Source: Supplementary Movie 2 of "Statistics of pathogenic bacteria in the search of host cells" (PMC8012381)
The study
The authors film the bacterium Salmonella Typhimurium close to a glass surface, with and without human T84 colonic epithelial cells, track individual bacteria, and use mathematical modelling to ask how they move and how they search for host cells.

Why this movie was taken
It is one of a set illustrating individual trajectories near a surface. No host cells are visible; the bacteria are most likely wild-type strain SL1344, in DMEM medium at 37 °C, though the movie's own description says only "ST". Single panel, phase contrast at ×40, with no fluorescent marker; focus is at the bottom coverslip under about 4 mm of liquid. Bacteria appear as dark rods on grey. A white circle marks one chosen bacterium and a white line its tracked path. The paper gives a recording rate of 35 frames per second (about 0.03 s per frame) and a field of about 224 × 167 µm; no clock or scale bar is seen in the two frames checked, and the movie's playback timing is not stated.

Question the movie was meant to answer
What path does the marked bacterium follow near the surface, and does its direction or speed change along the way?

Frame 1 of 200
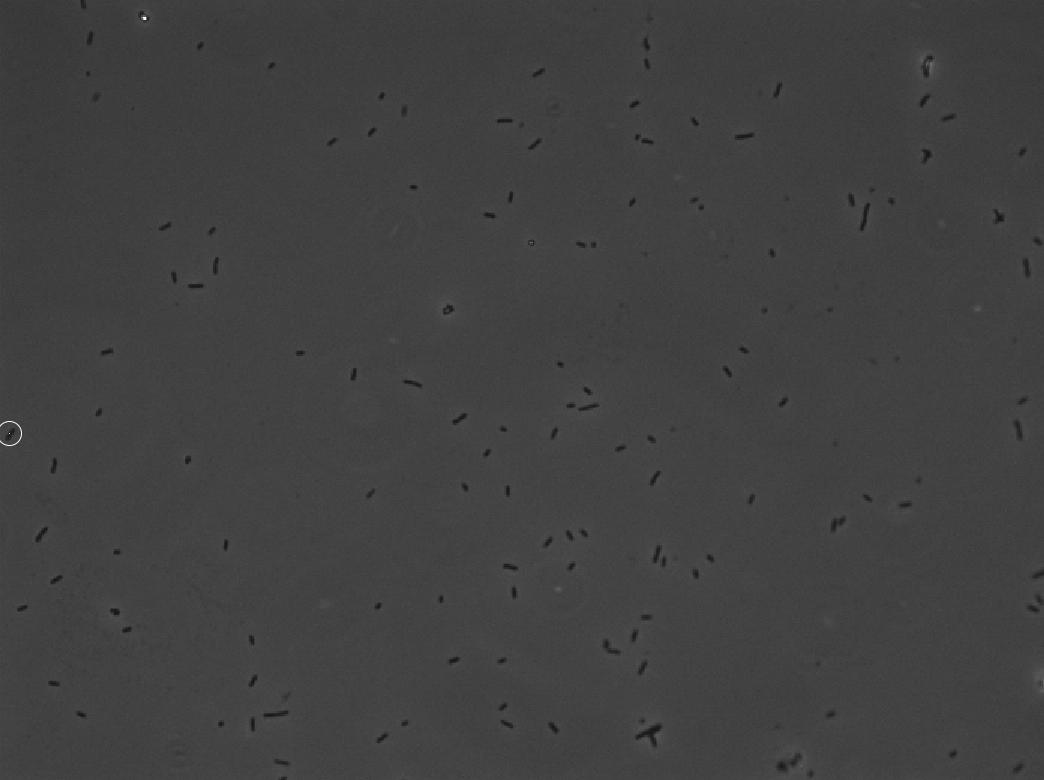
Salmonella Typhimurium swims by spinning several helical flagella that bundle behind the rod, each turned by a membrane motor driven by proton flow. In other work on enteric bacteria, counter-clockwise rotation gives a run, and a motor switching to clockwise, triggered by phosphorylated CheY, loosens the bundle and turns the cell. Near glass the physics changes: the body and bundle counter-rotate, drag against the wall bends runs into arcs, typically clockwise seen from the liquid side, and hydrodynamic attraction helps hold the cell there. Salmonella on glass does swim along right-handed curves at about 30 µm/s in other work (PMC3406100). Such near-surface swimming lets it scan for host cells, though none are present here. The flagella are too thin to resolve, so motor behaviour must be inferred from each body's path.

At the start, scattered rods, most about 2–5 µm long and the longest just over 6 µm, lie sharply focused at the coverslip; the longest are probably cells close to division or end-to-end pairs. Fainter, blurred bodies are probably cells slightly above the glass, and a few rods touch in small clusters. One frame cannot separate swimmers from stuck cells. The marked bacterium is at the very edge of the field with no path yet drawn. At 35 frames per second, 200 frames cover about 6 s, enough to test whether it curves steadily, turns abruptly, slows or stops.

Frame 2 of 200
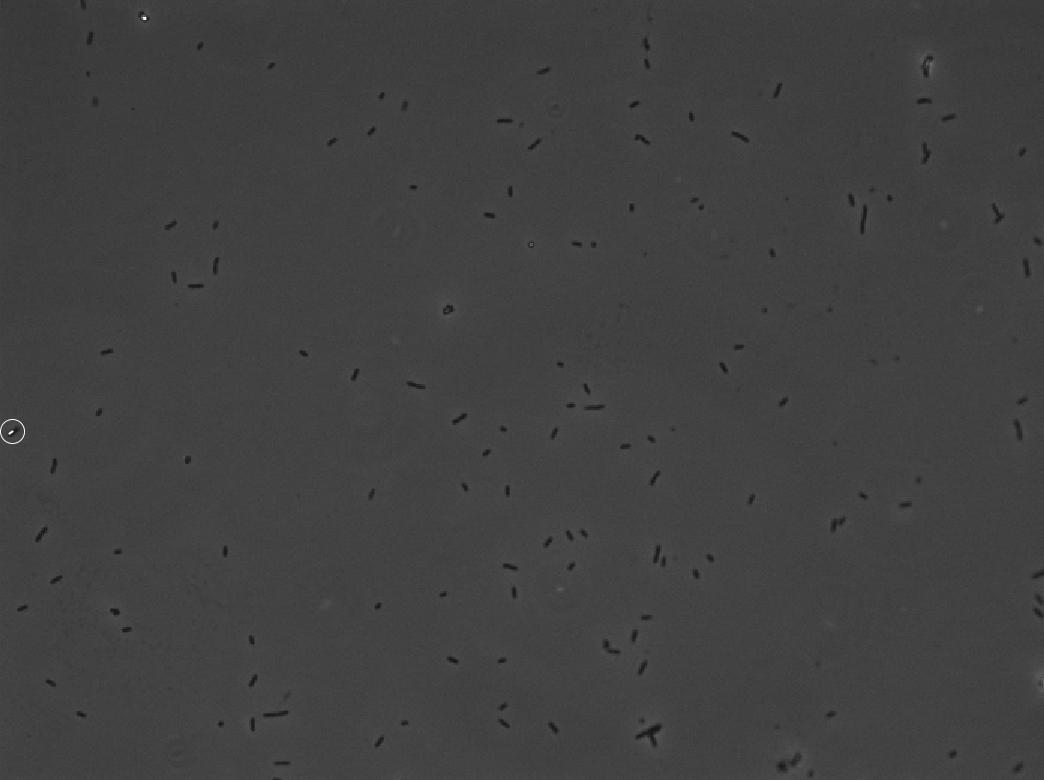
The marked Salmonella is already swimming, moving from the edge into the field. It advances roughly 0.8 µm in one frame, or about 25–30 µm/s if frames are 0.03 s apart, a rough value because so short a step is sensitive to tracking error. That pace fits a bundle pushing a cell along, and is far too fast for diffusion of a rod this size.

Swimmers and non-swimmers now separate. Many rods hold position and angle, probably stuck to the glass or with idle motors, while others shift about 1 µm in opposing directions. Flow would carry neighbours together, so these cells are propelling themselves.

Several movers, including the marked one, also change body angle by tens of degrees. This is probably wobble: a bundle off the body axis makes the rod precess as it counter-rotates. A motor-switching tumble is possible, but one step cannot show a lasting change of course or any arc.

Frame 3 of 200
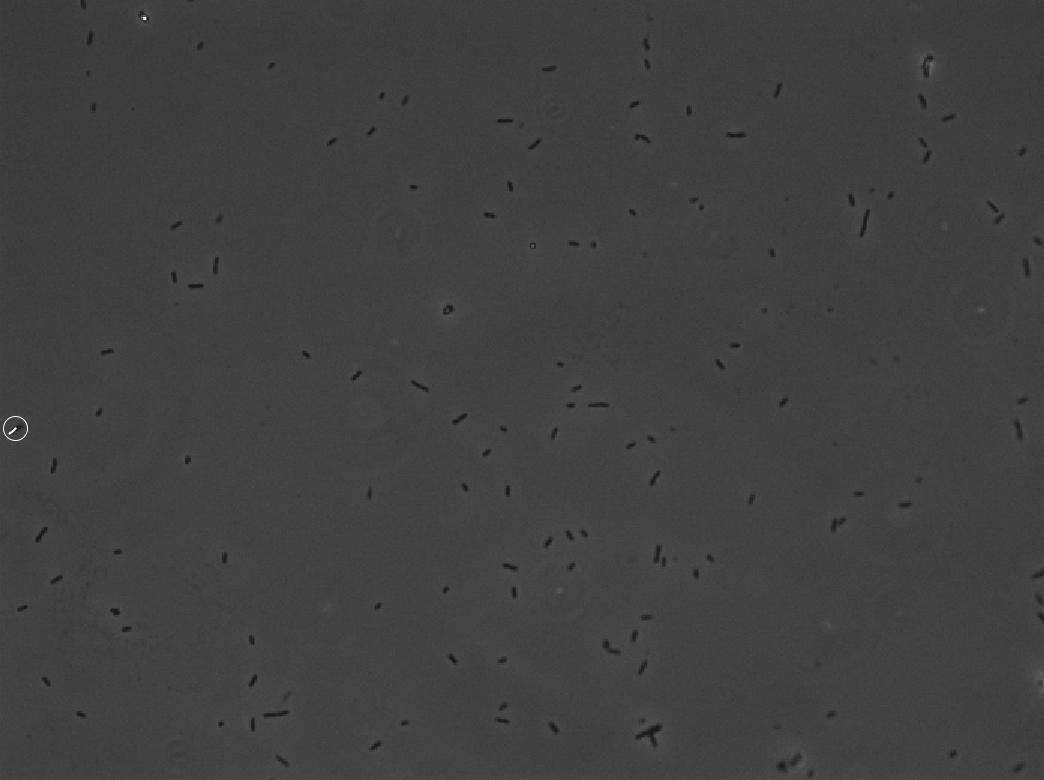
The marked Salmonella keeps running. It advances about another 1 µm along nearly the same heading, roughly 30–35 µm/s at 0.03 s per frame, so the small difference from the last step is within tracking error. Its body now lies at a shallower angle than its path, which still points the same way. A changed body angle without a changed course favours wobble over a tumble, although two steps are too few to show any curvature.

Other swimmers also advance about 1 µm while their bodies swing, including a long, possibly pre-division rod. One cell turns by more than 45° with little displacement. It could be wobbling, tumbling or pivoting on an attached pole, and later frames should tell these apart.

Two pairs that overlapped or touched now show a gap as one partner moves off. At least some of the small clusters noted earlier are therefore passing encounters rather than adhesion. Many other rods stay fixed, consistent with attachment.

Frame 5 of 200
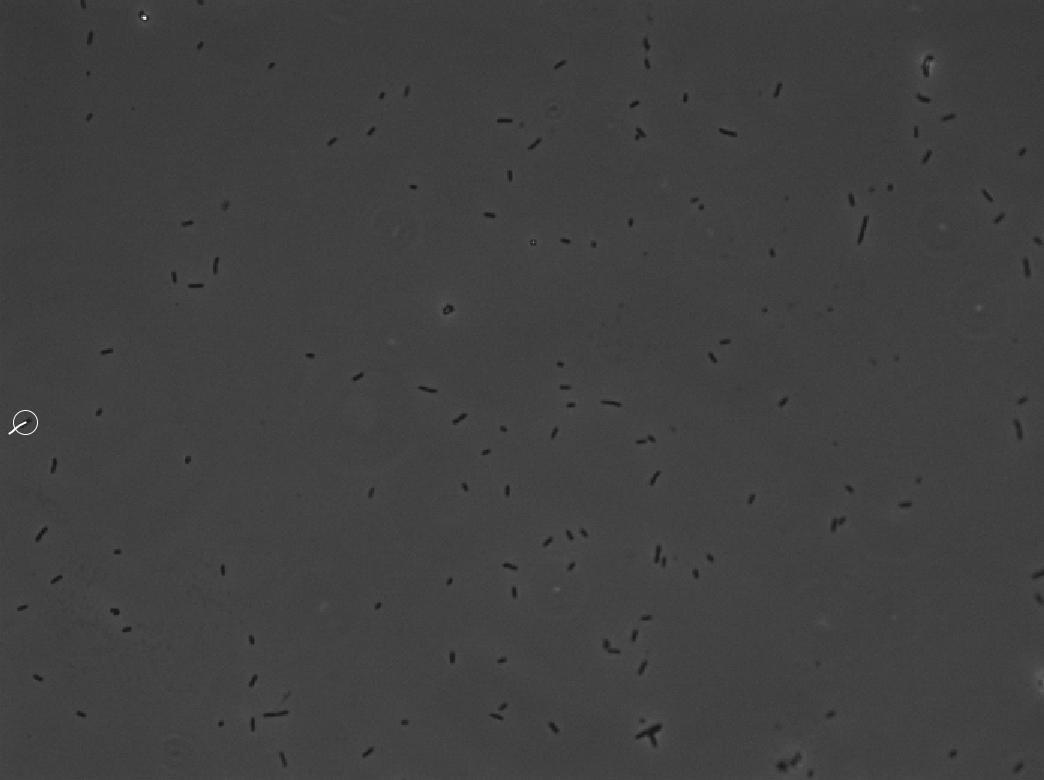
The marked Salmonella is still running, and its flagellar bundle shows no sign of stalling. It covers about 2.5 µm in two frames, or roughly 40–45 µm/s at 35 frames per second. That is faster than the earlier estimates, but steps of about 1.1 and then 1.4 µm are too noisy to prove acceleration. Its path also flattens by about 10°. This could be the start of wall-induced curvature, but wobble or tracking error could produce as much.

Neighbouring swimmers strengthen the wobble explanation. A long rod swings towards its direction of travel and then back within two frames while continuing on course. A shorter swimmer also changes tilt back and forth while covering about 2.6 µm. A tumble would be expected to leave a new heading, whereas precession of the counter-rotating body returns the angle; at this frame rate the true wobble frequency may be undersampled.

One curved rod, about 3.5 µm long and lying in the upper group, behaves differently. It has turned the same way in every frame so far, by very roughly 60° each time, while its centre moves less than 0.5 µm. A slow swimmer would rock back; this cell is probably held to the glass and being spun by a motor.

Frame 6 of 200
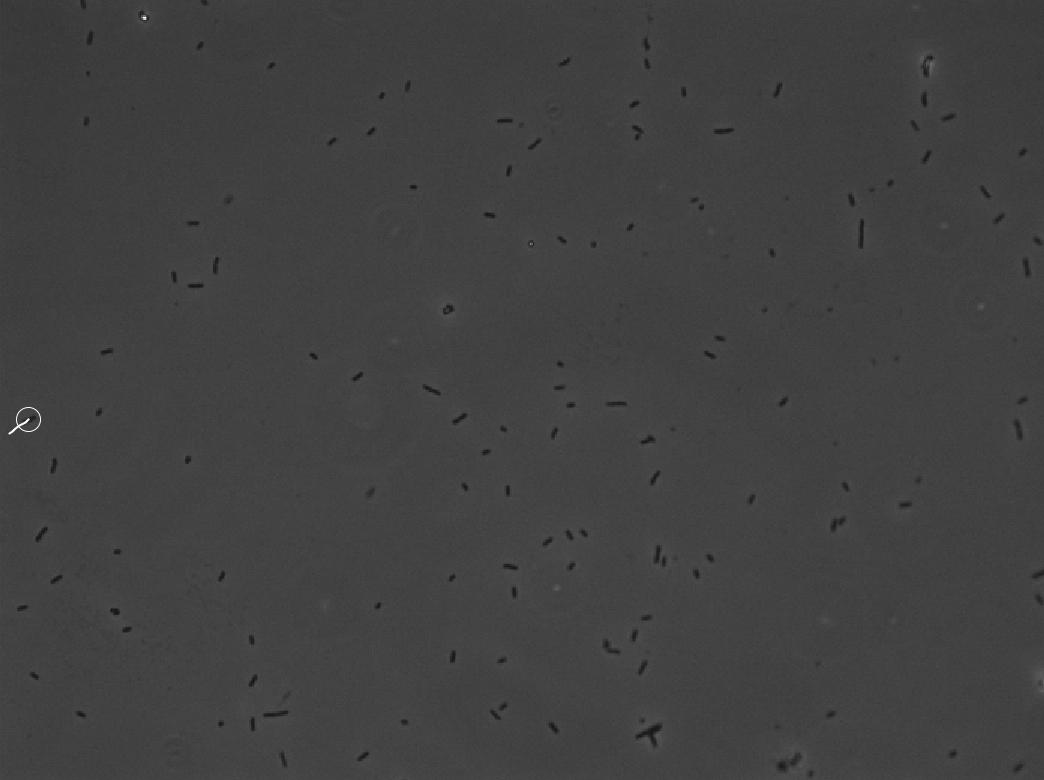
The marked Salmonella continues its run, with its flagellar bundle still driving it along. It advances about 0.9–1 µm, or roughly 30–35 µm/s at 35 frames per second, back to its earlier pace. Its path also steepens again, undoing the slight flattening in the last note. That deviation therefore looks like wobble or tracking error rather than the start of a wall-induced arc, and the apparent speed-up is not sustained.

Other swimmers keep moving independently. One short rod in the same part of the field covers about 1.3 µm while its body swings across its line of travel, again consistent with precession. Another rod stays almost in place but becomes paler and blurred, so it is probably lifting or tilting away from the glass. The rod spinning in the upper group turns by another 65° or so, in the same sense as every step before, and its midpoint hardly moves. A tumble would not repeat so regularly. A cell stuck by a flagellum, whose motor then turns the body instead of the filament, would.

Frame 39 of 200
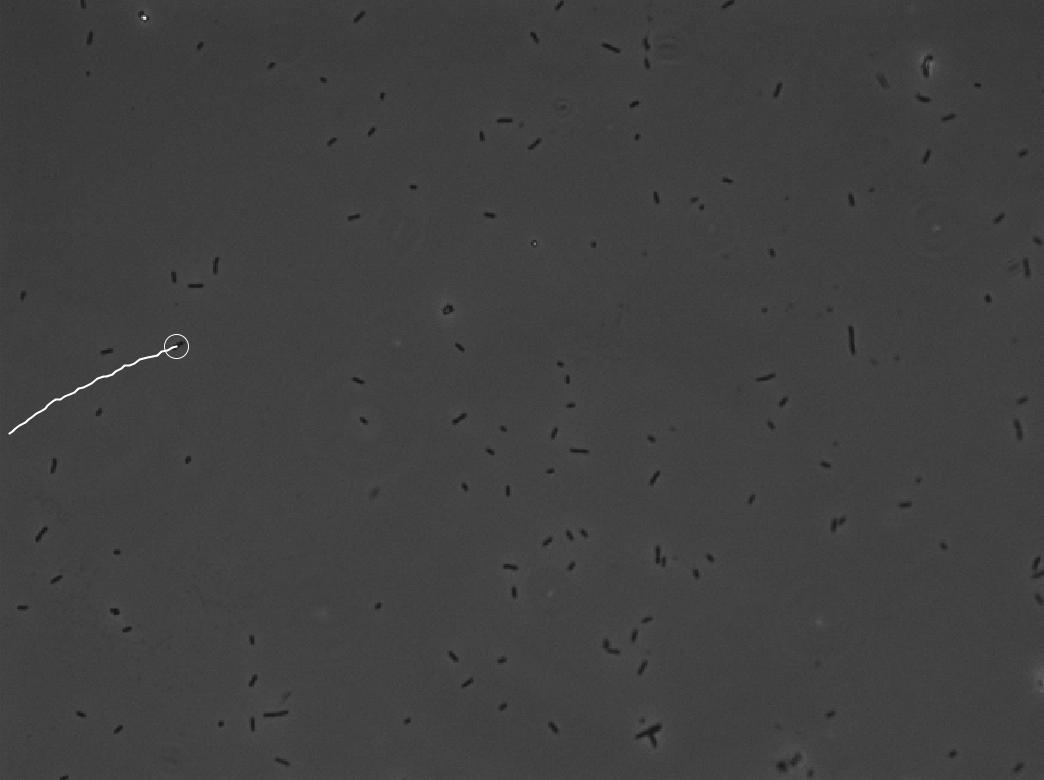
The marked Salmonella has stayed in one long run, so its motors have probably kept the bundle intact. It travels about 36 µm in 33 frames, averaging roughly 38 µm/s at 35 frames per second, and the latest steps keep that pace. It passes a stationary rod about 5 µm away without slowing or deflecting.

Its heading has slowly drifted by about 15°, clockwise as displayed. That would fit drag from the glass bending the run, with a radius near 140 µm, but rotational diffusion could turn a cell as much in a second. The wall is certainly acting on its neighbours: most swimmers tracked over this second also bend clockwise, several of them with radii of only 20–40 µm. The marked track's small ripples every 5 µm or so repeat without changing the course. They suggest body wobble at roughly 7–8 Hz, though tracking jitter contributes and faster wobble would be undersampled.

Around it, swimmers have redistributed while most rods hold place, confirming a persistently attached or idle fraction. The curved rod in the upper group has kept spinning on the spot, about 65° per frame and always the same way, or some six turns a second. That is how a cell tethered by one flagellum behaves, with a motor that has not reversed.

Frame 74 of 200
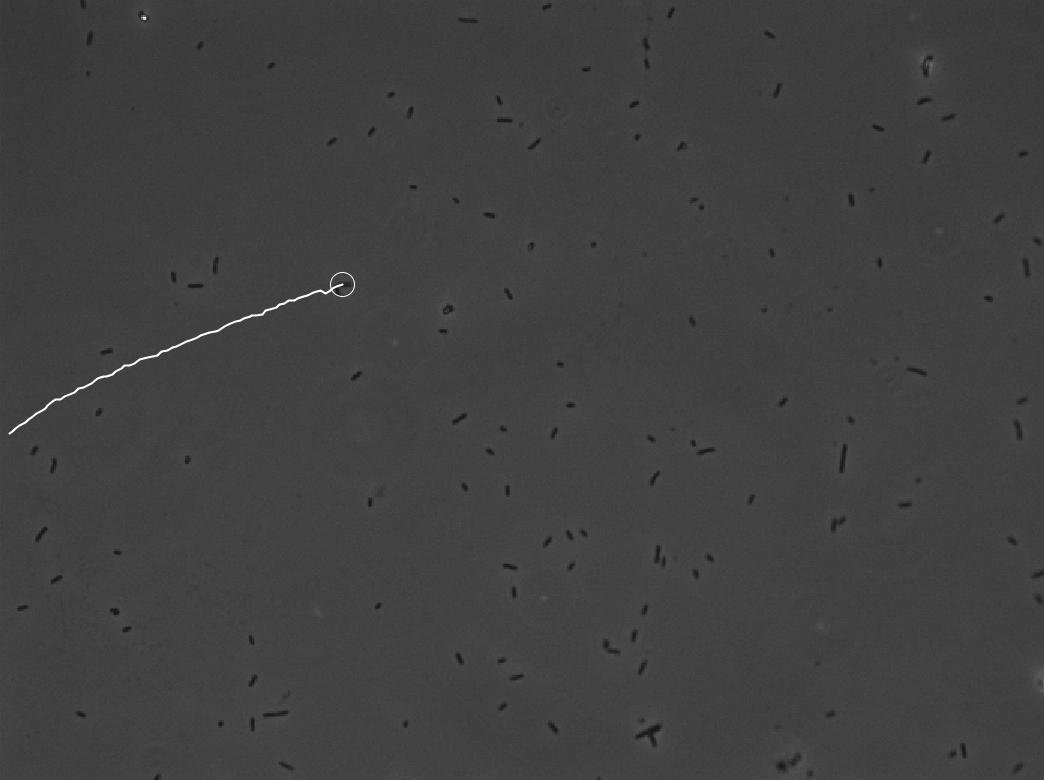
The marked Salmonella keeps its run going for another second with no lasting turn, so its motors have probably continued to drive an intact bundle. It covers about 38 µm in 35 frames, again about 38 µm/s, and its average heading over this stretch is within a few degrees of its course at the end of the last one. A steady 140 µm arc would have turned it by about 16°, and it turned by roughly half of that, so the wall-bending suggested in the last note is weak and variable.

Near the end the track dips for one step and then recovers its course. This coincides with another swimmer approaching ahead and reaching the marked cell over the last few frames. A brief hydrodynamic deflection is possible, but the dip starts with the cells almost 5 µm apart, so wobble or tracking error could also explain it. A true tumble would more likely leave a new heading. By the last frame the bodies still touch, but the marked cell is already ahead and the other is slipping behind it.

The oncoming cell makes a useful contrast. It reaches the encounter along a clockwise arc of about 30 µm radius, so wall drag is bending it strongly where the marked cell runs nearly straight.

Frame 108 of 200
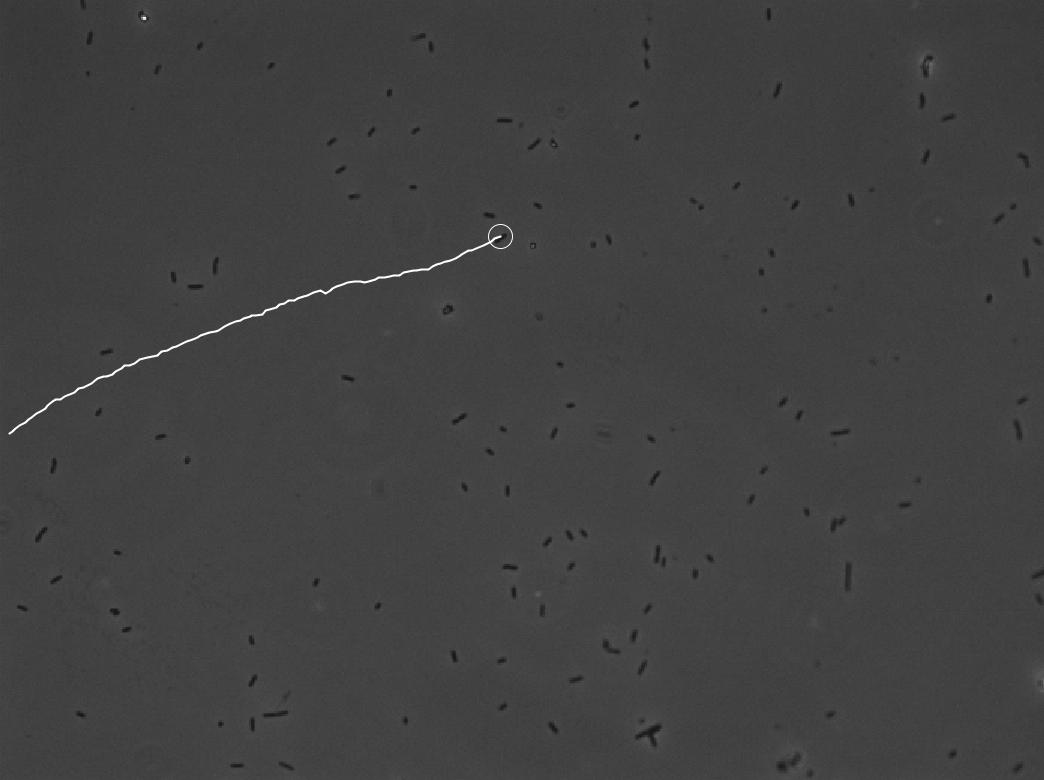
The marked Salmonella is still running, but its course has now bent in both directions. It covers about 35 µm in 34 frames, or roughly 36 µm/s, so its bundle has probably stayed intact. The encounter did not divert it for long. The other swimmer separates behind it and goes on round its own clockwise arc, of about 20 µm radius, at some 30 µm/s, so the two identities are clear and neither cell stops or sticks.

After the encounter, the marked cell's heading flattens to about 10° above horizontal, then swings back to about 25° in the second half of the interval. Its pace dips briefly to just over 30 µm/s as this bend begins, which is close to the tracking noise. Steady wall drag should keep bending a run the same way, so rotational diffusion, or brief changes in the bundle, probably contribute as much.

About 7 µm ahead, a rod holds its place while alternating from frame to frame between lying flat and appearing end-on, as a cell tethered near one pole and turned by its flagella would. A long rod about 6 µm long, probably near division, has swum about 25 µm, or roughly 26 µm/s. Its greater drag could explain the slower pace.

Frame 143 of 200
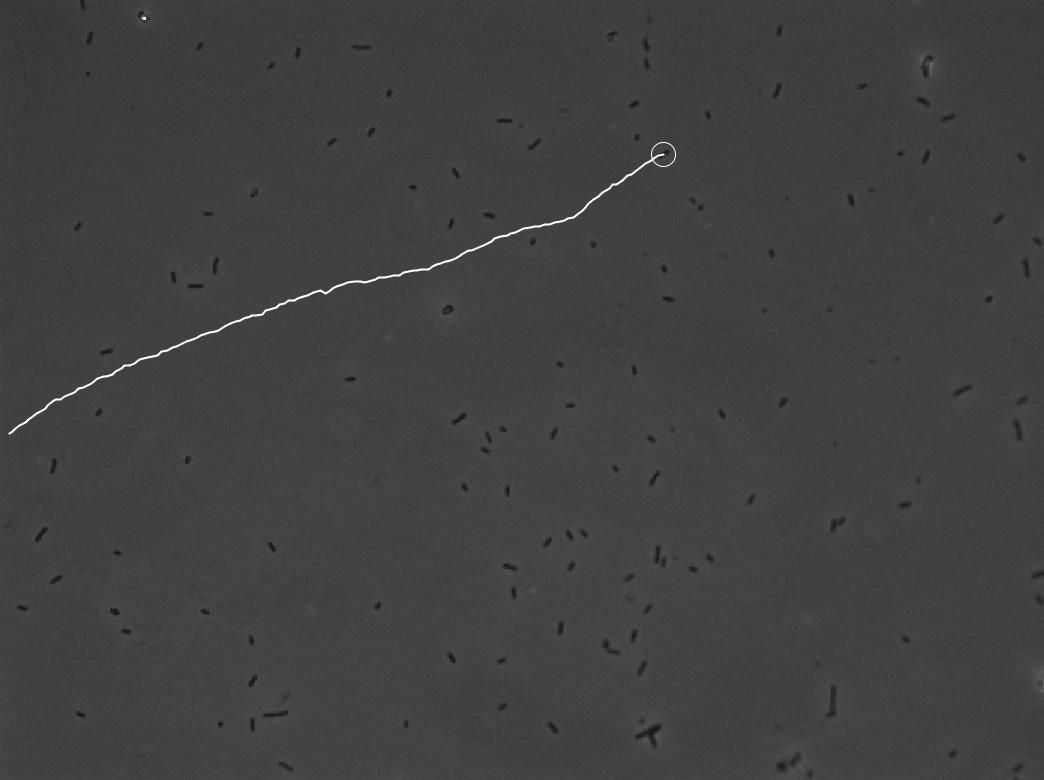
The marked Salmonella has now made its clearest change of course, yet it keeps swimming at full pace. It covers about 40 µm in 35 frames, again close to 40 µm/s. Midway, over about four frames (roughly 0.1 s), its heading shifts from about 12° to 35° above horizontal, and it holds that new course for about 23 µm.

A turn this quick and lasting fits neither wobble nor smooth wall drag, and it bends against the clockwise sense most swimmers show. It happens as the marked cell catches up with a slower swimmer on a converging course. The two come within about 4 µm, and the marked cell turns to pass just behind the other, where that cell's flagella probably trail. Contact with the bundle, or the flow it drives, is therefore a good candidate. A brief partial loosening of its own bundle is the alternative: tumbles in E. coli turn cells by 62–68° on average, and modelling predicts smaller turns when only one filament leaves the bundle (PMC8291660). The spinning, tethered rod is an unlikely cause, because the marked cell passes it at about 4 µm and turns only some 8 µm later.

The tethered rod returns to end-on about every three frames, so its motors remain active. The long swimmer travels another 27 µm and ends with its leading tip over a short rod stuck in its path.

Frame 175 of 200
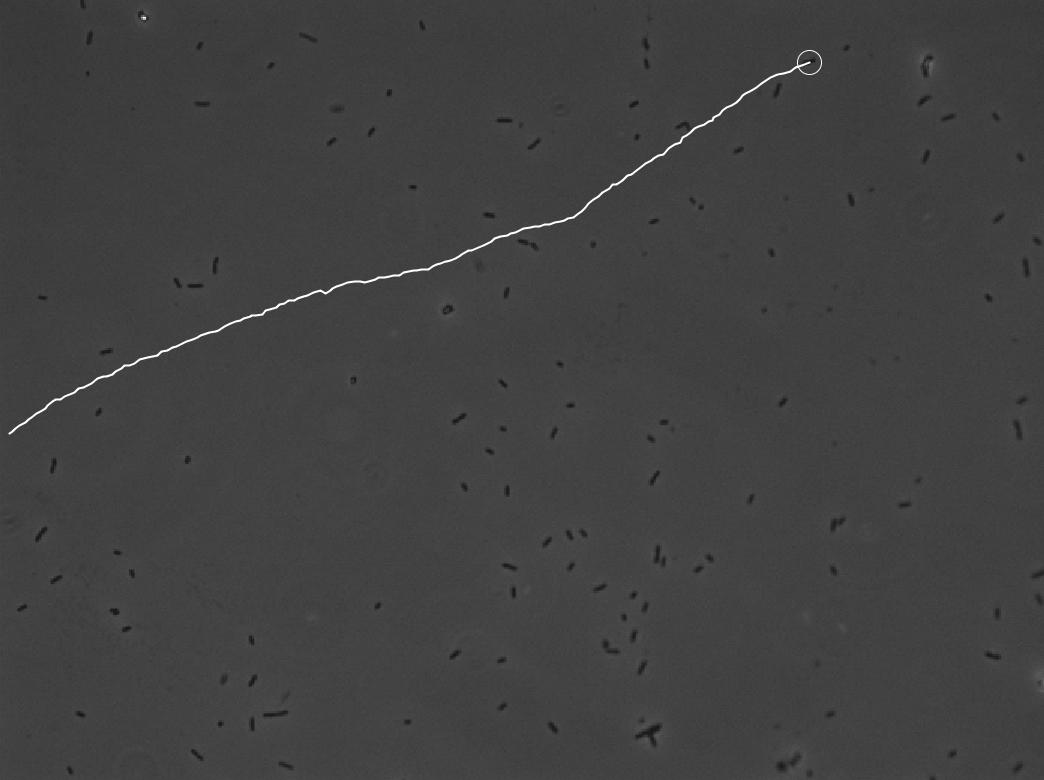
The marked Salmonella has kept its flagella driving it at full pace, and the course it took after the quick turn has lasted. It covers about 37 µm in 32 frames, or roughly 40 µm/s. It held the new heading for some 50 µm in total, which strengthens the case for a true reorientation rather than wobble. A steady 140 µm arc would have turned it by about 20° over that distance, and it turned by only about 5°, so wall drag is bending this run very little.

In the last 8 µm or so, the heading flattens from about 35° to near 25°, and the cell speeds up to almost 50 µm/s for about 0.3 s. Both happen as it passes within about 3 µm of a fixed rod, its tip nearly touching the rod's end, and it leans towards that side. Hydrodynamic interaction or flagellar contact could explain this, as could random reorientation; with bodies so close, part of the speed change may be tracking error.

The tethered rod behind it still flips, even as another swimmer comes alongside. A V-shaped cell, probably a doublet bent at its division site, approaches the recent track at about 30 µm/s. It alternates between an open V and an end-on view, so it rolls as it swims.

